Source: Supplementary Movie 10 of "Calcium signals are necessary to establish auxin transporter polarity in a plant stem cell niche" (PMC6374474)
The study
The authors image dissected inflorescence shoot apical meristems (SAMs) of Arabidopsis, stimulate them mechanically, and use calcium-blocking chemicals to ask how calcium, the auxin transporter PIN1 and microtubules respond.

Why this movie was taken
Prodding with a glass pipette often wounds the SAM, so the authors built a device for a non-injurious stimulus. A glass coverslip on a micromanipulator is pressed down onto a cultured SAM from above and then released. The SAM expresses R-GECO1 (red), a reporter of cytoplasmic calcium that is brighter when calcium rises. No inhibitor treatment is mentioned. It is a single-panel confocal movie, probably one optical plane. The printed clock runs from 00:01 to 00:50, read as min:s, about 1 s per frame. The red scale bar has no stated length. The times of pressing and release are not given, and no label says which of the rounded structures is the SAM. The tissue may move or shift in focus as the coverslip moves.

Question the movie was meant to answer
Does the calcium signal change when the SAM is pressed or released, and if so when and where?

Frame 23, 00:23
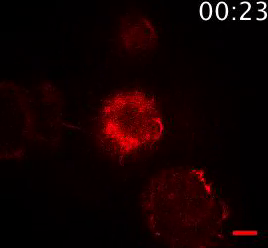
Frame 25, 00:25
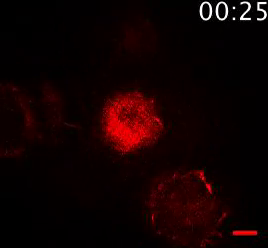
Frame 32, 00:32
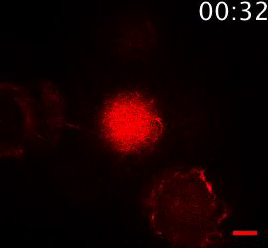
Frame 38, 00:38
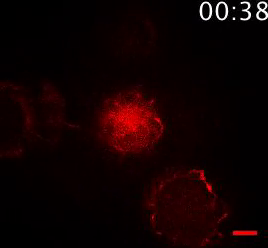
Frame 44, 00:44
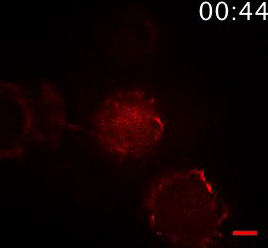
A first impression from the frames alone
Calcium pattern inverts: a ring with a dim centre fills to a disc, then shrinks to a bright spot where the hole was. Seen: at 00:23-00:25 R-GECO1 is high in a band around a dim centre. The disc is full by about 00:29. From 00:36 to 00:43 the last bright area lies over roughly the place where the hole was, slightly toward the far organ. The flank facing the neighbouring bud rises among the first and clears early. Inference: cells run a similar pulse at different start times, so the pattern is a phase delay rather than a difference in amplitude. The late disc could be the stem-cell centre responding more slowly. It could also be cells under the flat glass, if strain is greatest at the rim of a contact patch, or cells reached by inward relay. The background predicts none of these.

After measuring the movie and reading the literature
Released shoot tip: calcium fills inward, core last
In one plant shoot tip, after a glass plate was lifted off, the calcium signal seen in one optical slice appeared first as a ring, filled the middle within about three seconds, and about ten seconds later faded in the same order, leaving the middle lit last.

What cannot be tested comes first. This is one meristem, one release and one optical slice, with no record of depth, glass contact or cell type. The pattern is seen; its cause is not.

The pattern is real. At 23-24 s the slice shows a bright ring with a dim middle, by 28-30 s a full disc, and from 36 s a shrinking central spot. On a cell-sized grid, 40 of 44 outer blocks start before the earliest of 8 core blocks, and 44 of 44 end before the core median. The late spot covers 83% of the earlier hole, against 32% for shifted holes, P=0.011. Early starters are early finishers (rho 0.73, n=52; 0.61 after removing radius). It is not a pure delay: the centre also lasts 16 s against 13-14 s at the rim. The ring is lopsided too, with west and south leading and the east side nearly as late as the core.

Focus movement does not explain it: the neighbouring bud is still from 25 s, clipping is under 1%, and the plane has no hole at rest.

A meristem dome is a tense skin over softer tissue, and the paper suggests that release restores that tension. An outside-in response would fit. A clue the first reader missed is a bright patch at 22 s, 84% of it inside the future hole, seen in a much wider section. The same x,y position thus responded early in one plane and late in another, which favours layers over a zone. But that patch is central, not a rim, so a simple shell does not predict it unless the flattened apex lay in the plane. A contact-patch effect remains open.

A slow stem-cell centre is neither supported nor excluded. In the pipette movies, mid-section blocks rise later than distance predicts in 25 of 30 (Movie 9) but only 4 of 18 (Movie 7).

The hole closes at about 1.5, then 4.4, then 5.7 um/s, against 2, then 0.5 um/s for lateral waves. Three intervals cannot separate relay from direct triggering.

Supplementary Fig. 11 prints 22, 30 and 50 s and a mean curve, skipping ring and late spot. The paper does describe a dark crescent behind pipette waves, and first-on, first-off order holds in both pipette movies (rho 0.60 and 0.85), so that part is known behaviour. What is left is its inward form after release. The nearest mechanics paper, PMC4659900, supports a tense shell but has no calcium.

Deciding test: z-stacks or side views with a membrane marker and glass reflection through release, in several meristems.

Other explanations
1. CONTACT PATCH (about 27%). Cells under the flat glass respond late because rim strain is greatest or they are released last.
FOR: the frame-22 patch lies on the hole as the glass lifts; in the paper's pipette tests the cells nearest the stimulus fade last.
AGAINST: those cells also rise first and stay high much longer. Contact was not imaged.

2. STEM-CELL CENTRE INTRINSICALLY SLOW (about 12%).
FOR: position; in Movie 9 the mid-section is later than distance from the pipette predicts in 25 of 30 blocks, median 1.1 s.
AGAINST: in Movie 7 only 4 of 18 are later, and the median is 1.2 s early. The same x,y is bright at frame 22. A straight-line fit can itself make residuals of this size. No marker, so neither supported nor excluded.

3. FOCUS OR DEPTH ARTEFACT (about 8%).
FOR: the plane clearly jumps between frames 22 and 23, and the bud settles about 1 px at 23-24.
AGAINST: filling (24-28) and the inverse fading (36-43) occur with stable outlines; a static bright shell cannot make the late spot.

4. OTHER (about 8%), including a wave entering from the west or south and crossing an oblique slice. FOR: west and south lead, east lags. AGAINST: the last region is the core, not the east edge, which fades by about 37 s.

5. DISPLAY CLIPPING OR BRIGHTER REST LEVEL. Either may widen plateaus or lift the centre; neither makes the order, since hole and ring differ far below saturation and baseline was subtracted.

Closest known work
PMC6374474 (source, opened), the nearest. Same: calcium rise on release; waves whose earliest cells away from the wound clear first (dark crescent). Differs, and what is left as new: for the coverslip, a ring that fills inward and a core that fades last. This is one event.

PMC4659900 (opened). Same: Arabidopsis SAMs pressed with a wide flat tip behave like a pressurised shell with stiffer outer layers, which makes surface-first sensing plausible. Differs: no calcium and no release response.

PMC3963930 (abstract only). Ring-shaped calcium pattern after mechanical stimulation of keratinocytes; animal cells, not release of compression.

The keyword searches covered titles and abstracts of open papers only. None returned a calcium map after release of compression in a meristem; paywalled work on touch and release was not searchable.

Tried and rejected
- Focus drift, saturation and resting brightness as full explanations: rejected.
- Radius alone behind the onset-offset correlation: rejected (partial 0.61).
- My first claim that Movies 7 and 9 show no slow centre: withdrawn. The direct test is split, 25 of 30 later in Movie 9 and 4 of 18 in Movie 7.
- My first closing speed (6-7 um/s): replaced by 1.5, 4.4 and 5.7 um/s.
- An outward wave from the frame-22 patch making the ring: would need the centre to fall to baseline within about 1 s and rise again; unlikely, and the planes differ.
- Movie 8's late central spot as a repeat: it sits at the ablation site, so not counted.
- One sector half-decay (30 degrees, outer bin, 23.9 s) is a fit failure near the bright crescent and is ignored.

